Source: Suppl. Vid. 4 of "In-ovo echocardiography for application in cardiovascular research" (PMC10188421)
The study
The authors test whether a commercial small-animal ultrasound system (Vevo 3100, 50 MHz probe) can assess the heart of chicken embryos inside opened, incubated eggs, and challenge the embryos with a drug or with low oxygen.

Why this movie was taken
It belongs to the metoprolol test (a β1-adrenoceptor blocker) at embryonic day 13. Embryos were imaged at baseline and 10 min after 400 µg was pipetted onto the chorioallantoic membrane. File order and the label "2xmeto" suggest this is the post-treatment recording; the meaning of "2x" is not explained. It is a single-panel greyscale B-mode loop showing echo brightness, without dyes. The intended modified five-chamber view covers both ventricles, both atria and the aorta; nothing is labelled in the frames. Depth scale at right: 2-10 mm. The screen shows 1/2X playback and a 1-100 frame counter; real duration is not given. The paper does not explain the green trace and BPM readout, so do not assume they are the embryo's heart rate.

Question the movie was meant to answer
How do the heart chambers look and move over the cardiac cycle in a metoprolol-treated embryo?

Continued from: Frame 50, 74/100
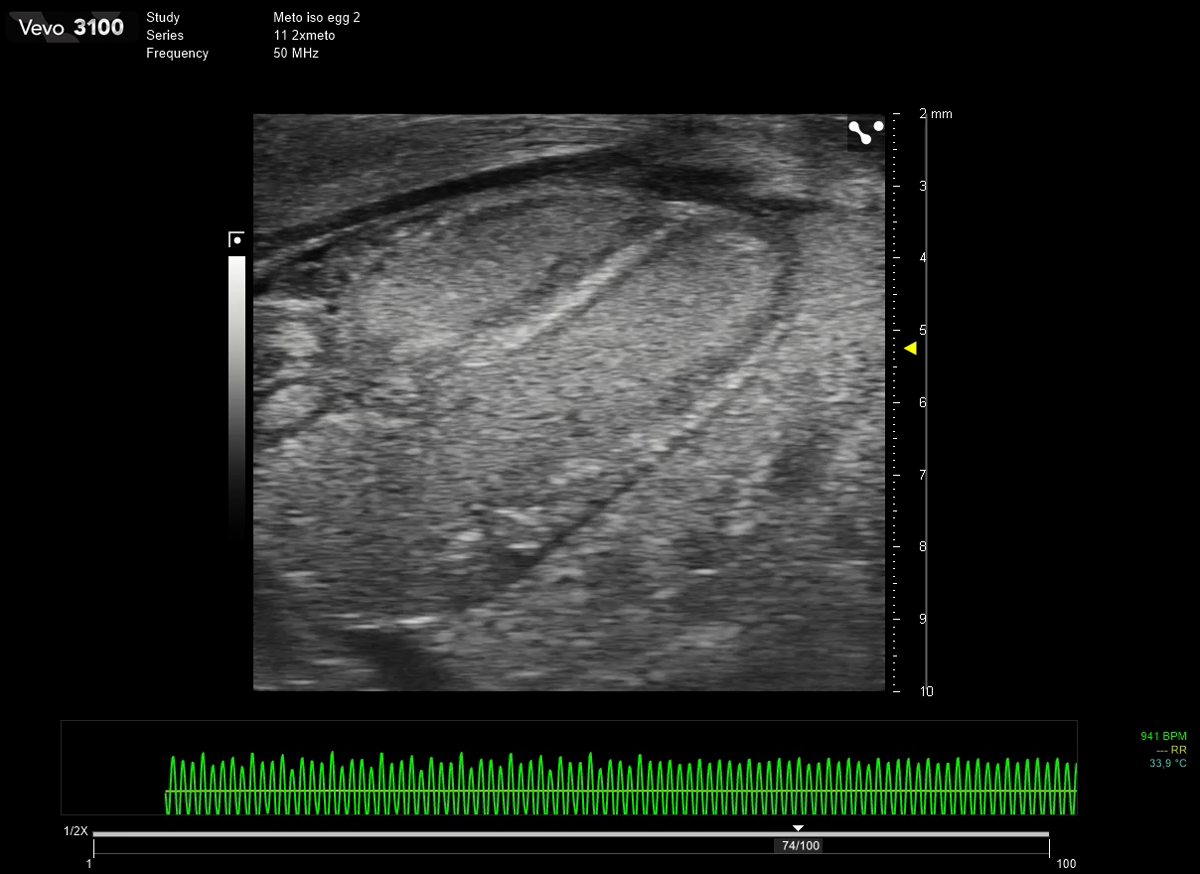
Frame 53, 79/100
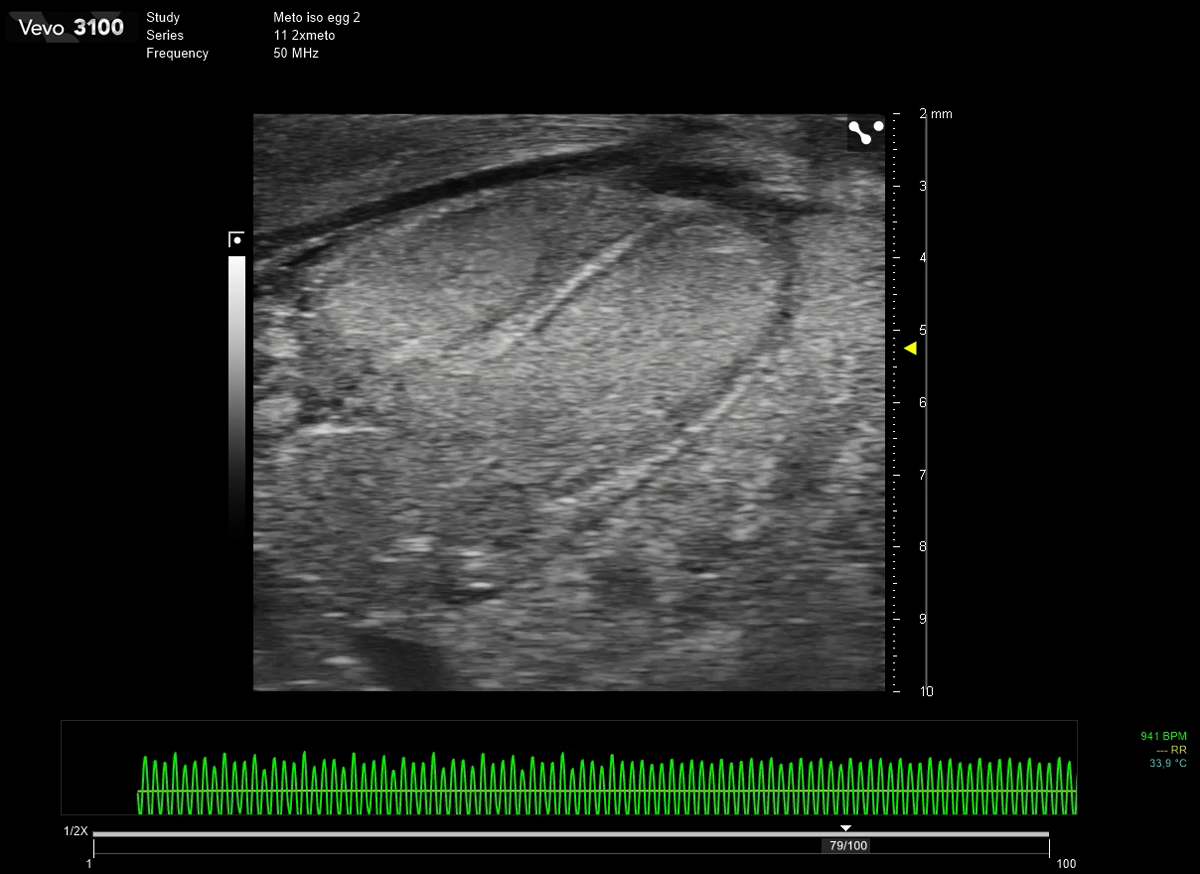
The ventricles pause in their filling, then take a third late step, probably driven by atrial contraction. From clock 74 to 76 almost nothing moves, so passive filling has nearly levelled off. Movement resumes by 77 and is largest between 77 and 79. The presumed atrioventricular junction echoes travel about 0.7 mm away from the apex, the basal edge of the superficial ventricle about 0.4 mm, and the presumed arteries less than 0.2 mm, while the apex barely moves. Such unequal motion argues against the whole heart simply sliding: the contracting atrium is probably pulling the ring toward itself while pushing blood through it. The septum becomes thin and sharp, as expected of relaxed muscle being stretched.

The step comes 28-29 counter units after the previous one, so atrial and ventricular timing still look regular. The deep atrial border fades again as the junction approaches, without proving that the atrium empties. A bright line appears beside the deeper artery; it may be vessel wall or junction tissue entering the plane.

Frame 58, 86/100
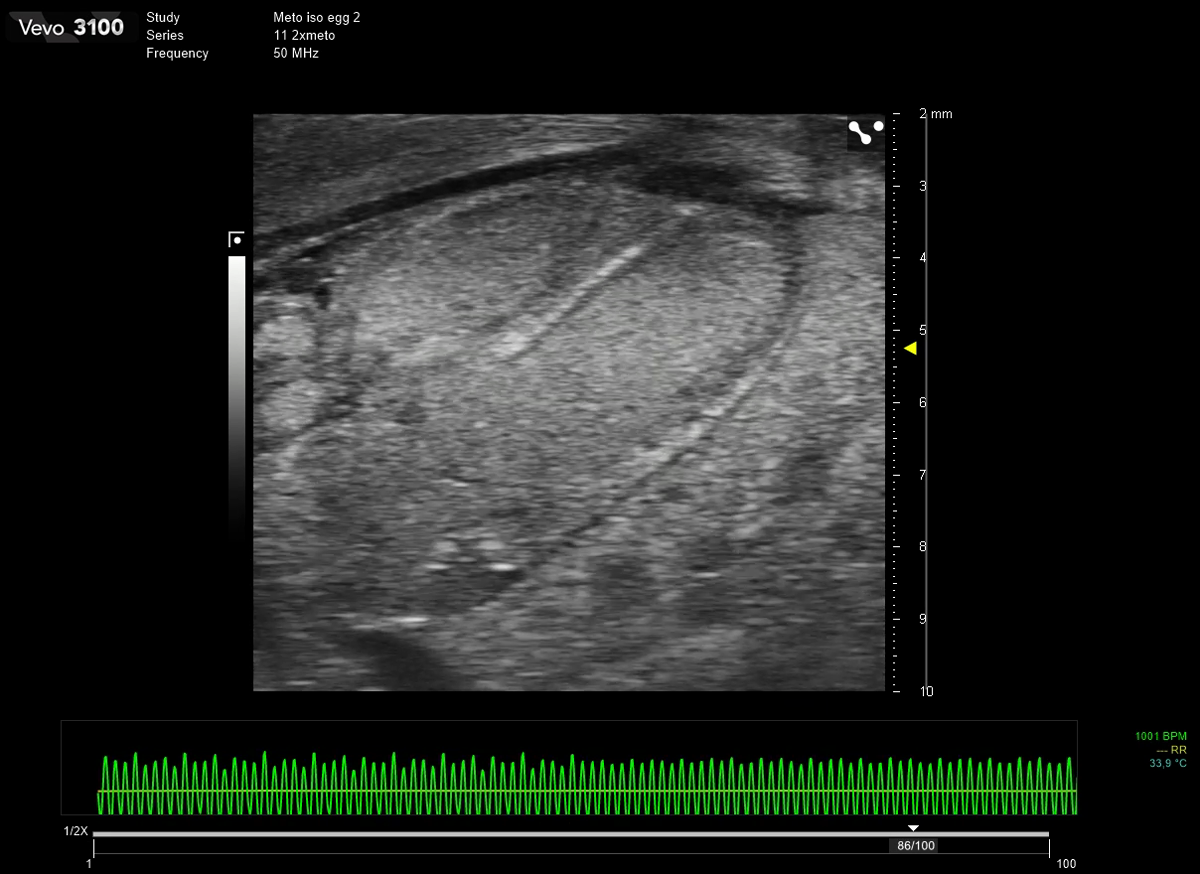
The ventricles finish filling, hold briefly, and then begin their fourth contraction in this loop. From 79 to 83 the base stays far from the apex and both cavities remain broad. By 85-86 the basal edge of the superficial ventricle has moved roughly 0.4-0.5 mm toward the apex and the presumed atrioventricular junction echoes about 0.3 mm. The septum regains a bright, thick basal end, while its faint apical end shortens. Excitation has probably passed from atria to ventricles, releasing calcium in the myocytes.

This state follows clock 58 by about 28 counter units, so four successive contractions now show no obvious dropped or irregular beat. The deep border is sharp by 83, before the base clearly moves, again fitting an atrium that relaxes first.

The presumed arteries become large and round, through ejection, re-entry into view, or both. The bright line seen beside the deeper one at 79 fades, and an oblique band then follows that vessel's margin, making vessel wall somewhat more likely than junction tissue.

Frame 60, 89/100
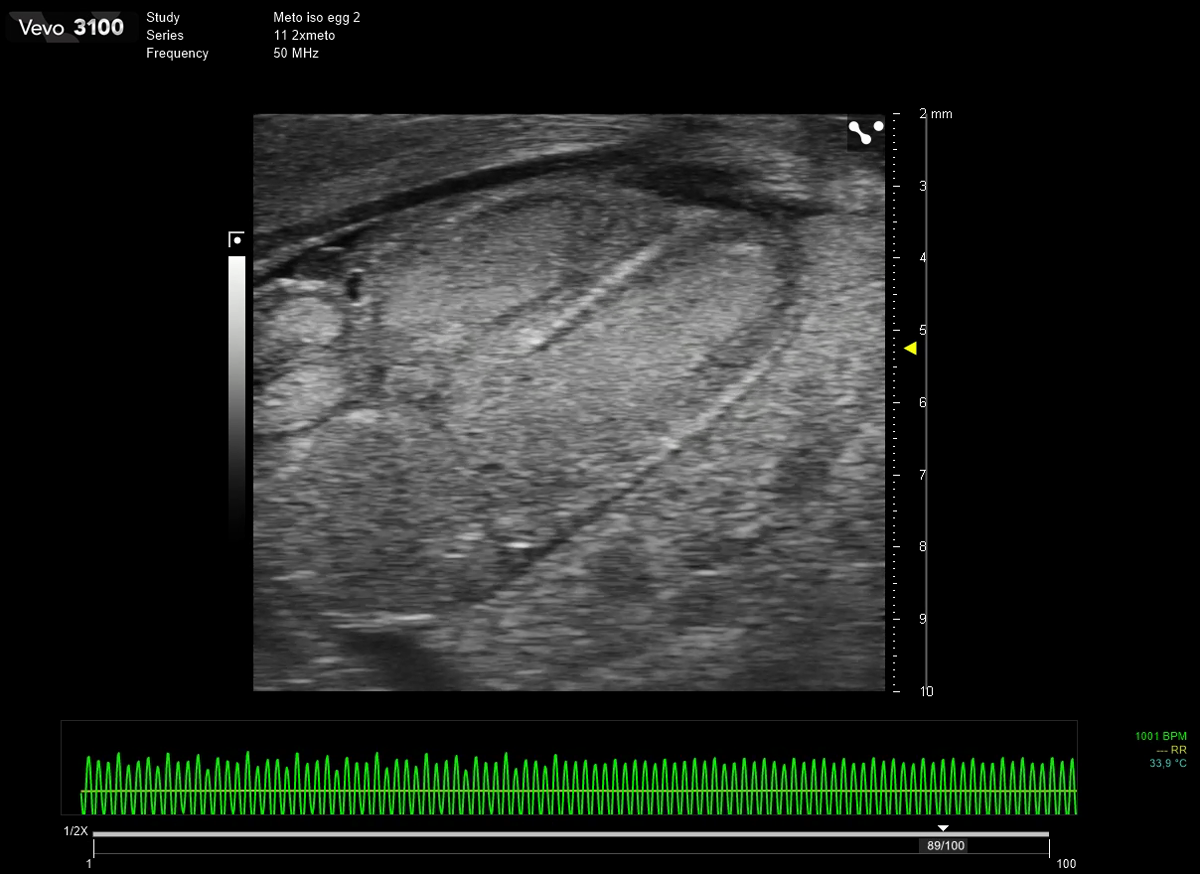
The ventricles are in the main shortening phase of their fourth contraction, probably ejecting, 28 counter units after the matching state at clock 61. The presumed arteries and the septum's basal end advance about 0.3 mm toward the apex, without clear slowing by 89. The septum again travels almost as a unit and shortens little, so the surrounding walls are probably doing most of the pulling now. The dark septal layer sharpens, while both cavities still hold much blood.

The presumed atrioventricular junction draws about 0.4 mm away from the nearly still deep border, and a rounded upper margin becomes distinct over the speckled region between them. This fits an atrium stretched by incoming venous blood behind closed valves, although neither flow nor valve closure is visible.

The faint rounded profile returns between the deeper artery and the septum, as it did at this phase around 32 and 61. It therefore enters the plane during contraction, each time the base descends, and is not confined to relaxation.

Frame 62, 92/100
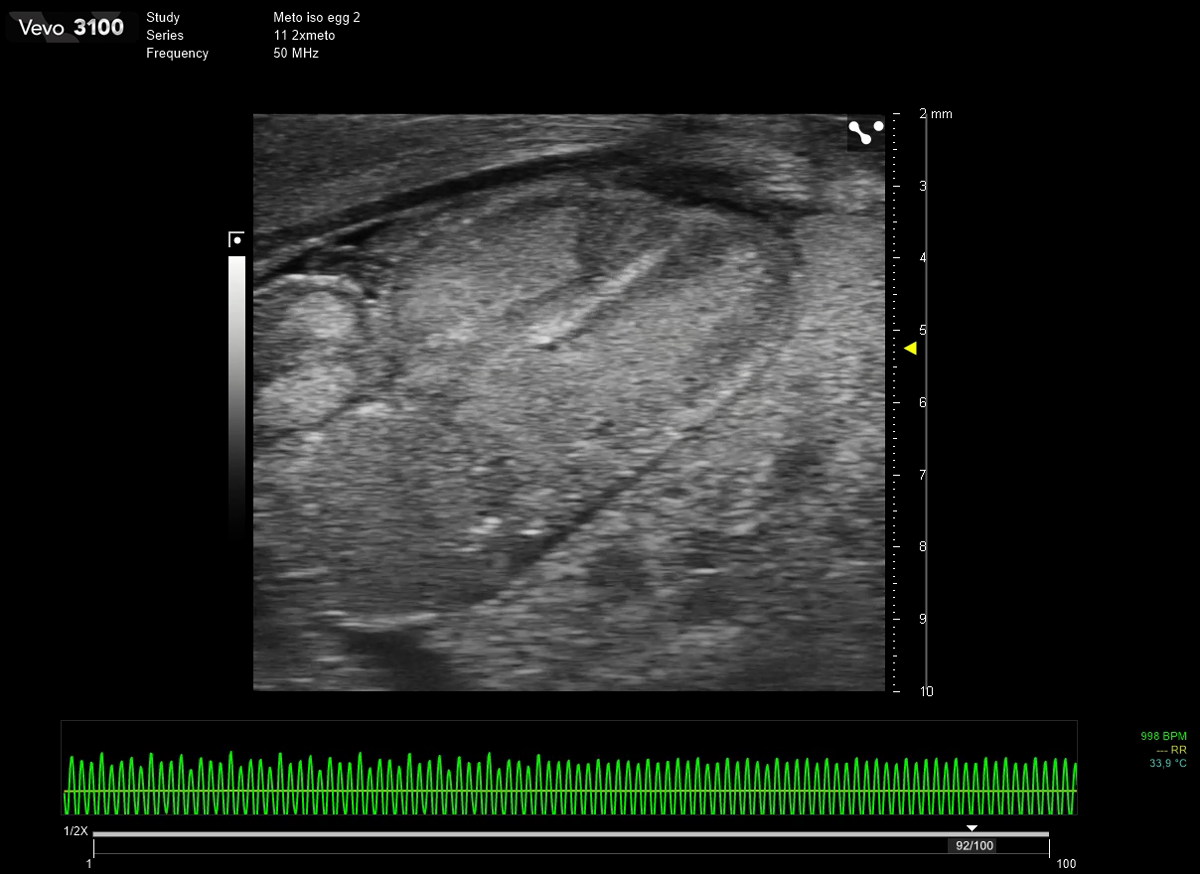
The ventricles move from the fast shortening phase into mid-to-late ejection, with no sign of relaxation yet. The presumed great arteries advance only about 0.2 mm further toward the apex, mostly by clock 91, and the septum's basal end hardly moves, so base descent is slowing, as it did 28 counter units earlier. Meanwhile dark muscle fills the apical part of the superficial ventricle and meets the remaining blood at a sharp edge. Contracting trabeculae have probably closed in there and pushed blood toward the base, although a shifted plane could add to this. The septum's apical end becomes less distinct as its basal part thickens.

The presumed atrioventricular junction echoes still draw 0.2-0.3 mm away from the nearly still deep border, so the atrium is probably still being enlarged and filled.

The rounded profile between the deeper artery and septum is less distinct again, and its identity stays open.

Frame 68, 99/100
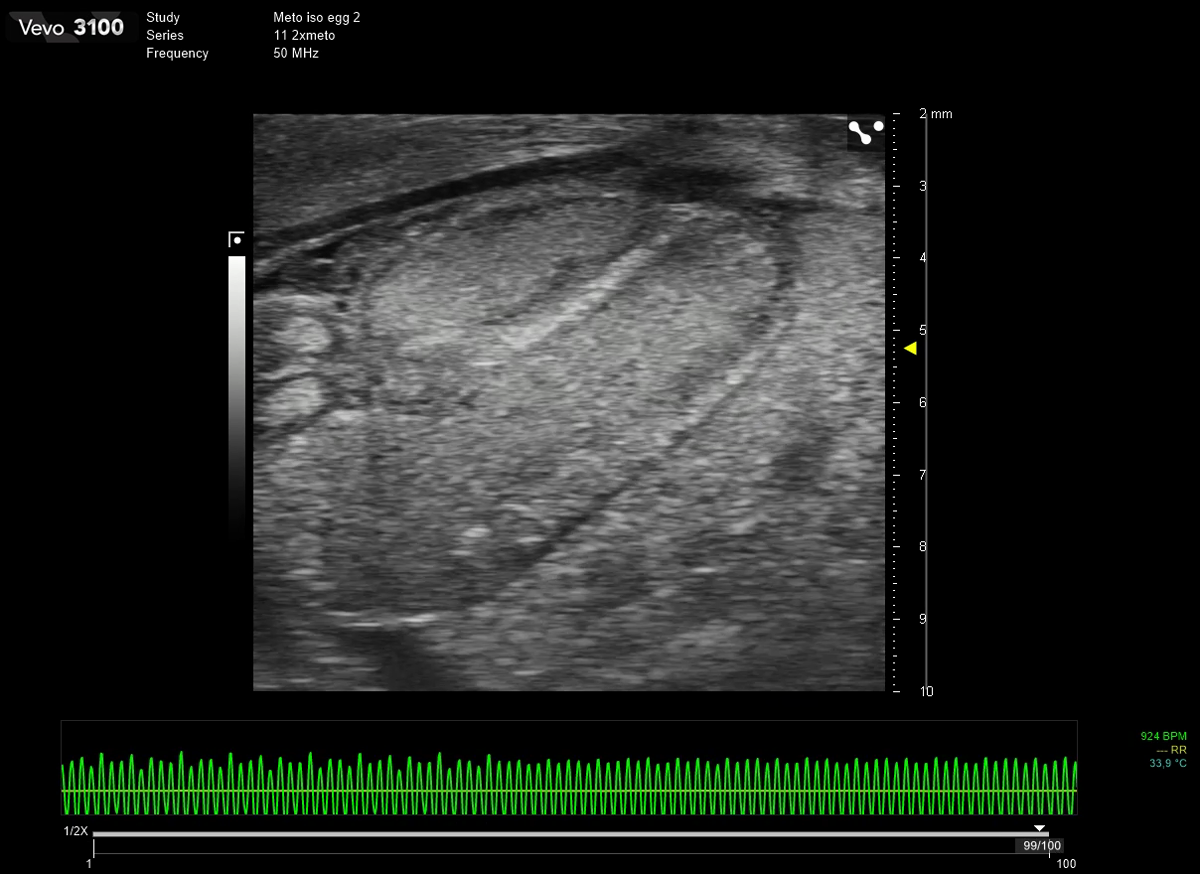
The ventricles finish their fourth contraction and relax into early filling. They stay contracted through clock 95, with a short, thick septum and crowded muscle in the superficial ventricle. That muscle thins by 97, and by 99 both cavities are broad again. The septum lengthens by about half a millimetre, mostly at 97-98, while the presumed arteries shrink and move about 0.3 mm away from the apex, as expected when ejection ends. Calcium reuptake and recoil probably drive this.

The septum bends near its base at 98-99, as at 13, 41-42 and 71, so the bend may reflect a recurring pressure difference between relaxing ventricles, or a recurring plane shift. The rounded profile beside the deeper artery is clear again at 98, the phase at which it stood out at 13, 42 and 71, so a real structure crossing the plane is likely; its identity stays open.

Relaxation again follows the last by about 28 units, so this treated heart keeps a regular beat throughout. In the paper's baseline loop, also labelled 11, a beat takes only about 21 units on a nearly equal time scale, so the treated heart beats more slowly. One embryo cannot prove that metoprolol is the cause, and the different slice prevents a comparison of strength.

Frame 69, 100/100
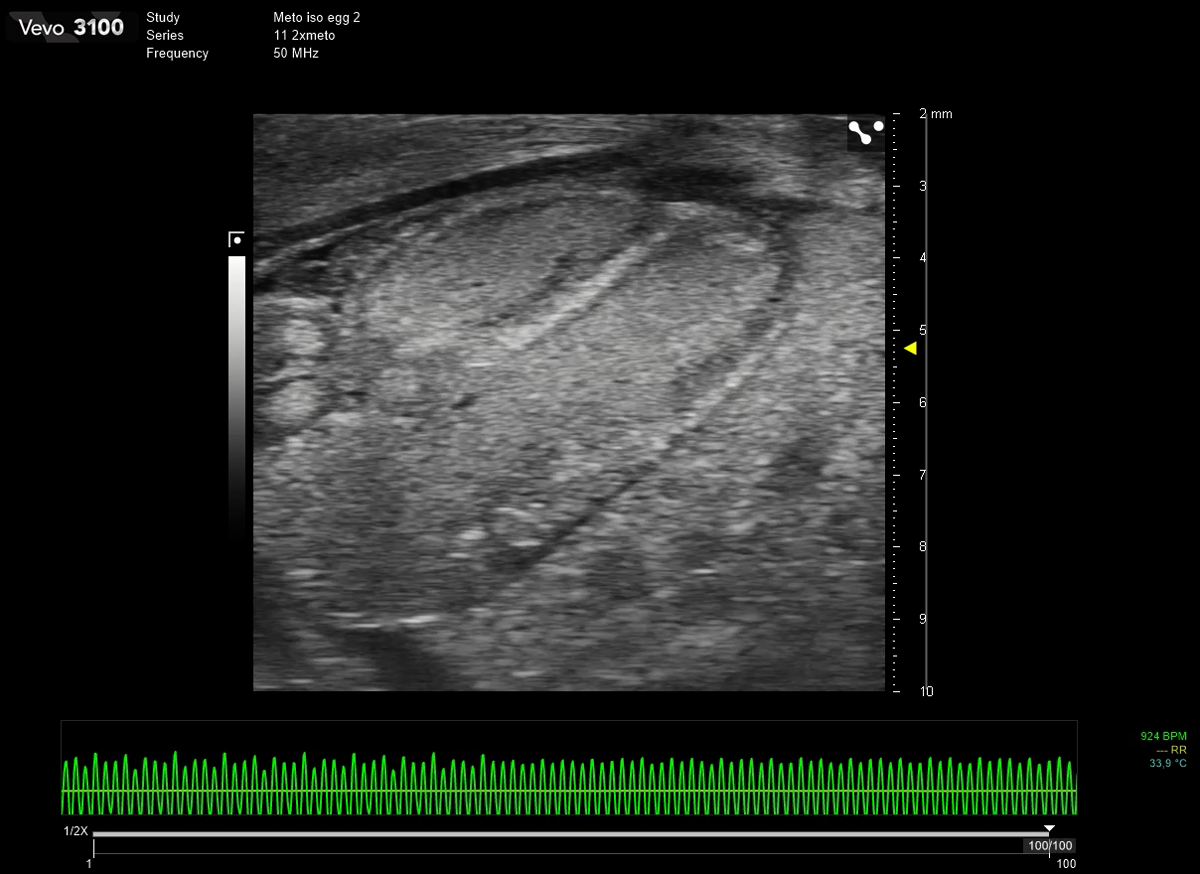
The ventricles are still in early filling as the loop ends, and the final step only adds slightly to the relaxation already described. The septum becomes a little slimmer and straighter, and its basal end moves about 0.1 mm away from the apex along with the presumed great arteries. The relaxed septal muscle is probably still being stretched as atrial blood enters. The loop stops before the next atrial push.

Extra short echoes sharpen at the presumed atrioventricular junction while the brightest one barely moves. Similar echoes appeared by clock 73, at nearly the same phase of the previous beat, so they probably belong to tissue that enters the plane or changes angle with each relaxation. Opening valve tissue is possible, but no leaflet can be traced.

The rounded profile between the deeper artery and the septum is now clearer, with a small dark gap beside it. This again favours a real structure in early diastole, perhaps part of an outflow tract, still unidentified.

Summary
This day-13 chicken heart pumps blood to the body and the chorioallantoic membrane. Its atria fill the ventricles, which then eject into the great arteries. The loop opens with a contraction already under way. The ventricles relax at about clock 11-13, 41-44, 69-71 and 97-99. Filling then slows, and a late step at about 18-21, 48-51 and 77-80 pulls the base away from the apex, probably atrial contraction. After a short pause, new contractions are visible by about 27-29, 55-58 and 85-86. The base descends about 1 mm toward the nearly still apex, and by 38, 66 and 95 the septum is thick and dark muscle crowds the superficial ventricle.

Known mechanisms underneath are calcium release and reuptake in the myocytes, which β1-receptors enhance and metoprolol should restrain. The cycle repeats every 28-29 counter units, so pacemaker firing and conduction look regular.

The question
The movie answers this partly. It clearly shows regular ventricular motion: contraction (29-38, 58-66, 86-95), relaxation (41-44, 69-71, 97-99) and late filling (18-21, 48-51, 77-80). The ventricles shorten largely by moving their base and still hold much blood late in contraction, although one plane cannot give ejection fraction. Atrial motion is only inferred, from the presumed atrioventricular junction moving against a deep border that fades and sharpens each beat. No valve leaflet can be traced, and the round arterial profiles cannot be identified as the aorta.

Set beside the paper's untreated loop that is also labelled 11, the treated beat is longer: about 28.7 against 21.3 counter units on nearly the same time scale, so the rate is roughly a quarter lower. That is the direction expected of β1-blockade. It is one embryo without a vehicle control, and the slices differ, so the cause is not proven and strength cannot be compared.

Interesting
1. The trace does not follow the heart, but it can probably time it. Both loops carry the same evenly spaced oscillation, with about 16 peaks per treated beat and 12 per baseline beat, while the BPM readout jumps between about 920 and 1070 and so cannot be counting every peak. If the oscillation is 50 Hz mains pickup, the heart beats about 185 times per minute after treatment and about 240 before; both lie within the 160-300 documented for chicken embryos (PMC7472362). Counting the readout as one peak per interval would give about 60 and 80, implausibly slow for the untreated heart. The displayed temperatures, 33.9 and 34.1 °C, hardly differ, so cooling is an unlikely reason for the slowing. I am confident that the beat is longer and moderately confident of the absolute rates. Acquisition timestamps and vehicle controls would test it.

2. The extra time seems to lie mainly between the start of contraction and the next late filling step. The treated heart shows a slow-filling plateau (44-46, 74-76), whereas the baseline heart appears to go from relaxation almost straight into its late step; the filled interval before contraction looks similar in both. A slower pacemaker would lengthen this plateau. Confidence is low, because the two slices differ. Doppler inflow recordings could decide.

3. The septum bends briefly during each relaxation (13, 41-42, 71, 98-99), at the same phase at which a rounded profile beside the deeper artery stands out. The two ventricles may lose pressure out of step, although a recurring plane shift could produce both. Confidence is low. Two-ventricle pressure recordings or short-axis imaging could decide.

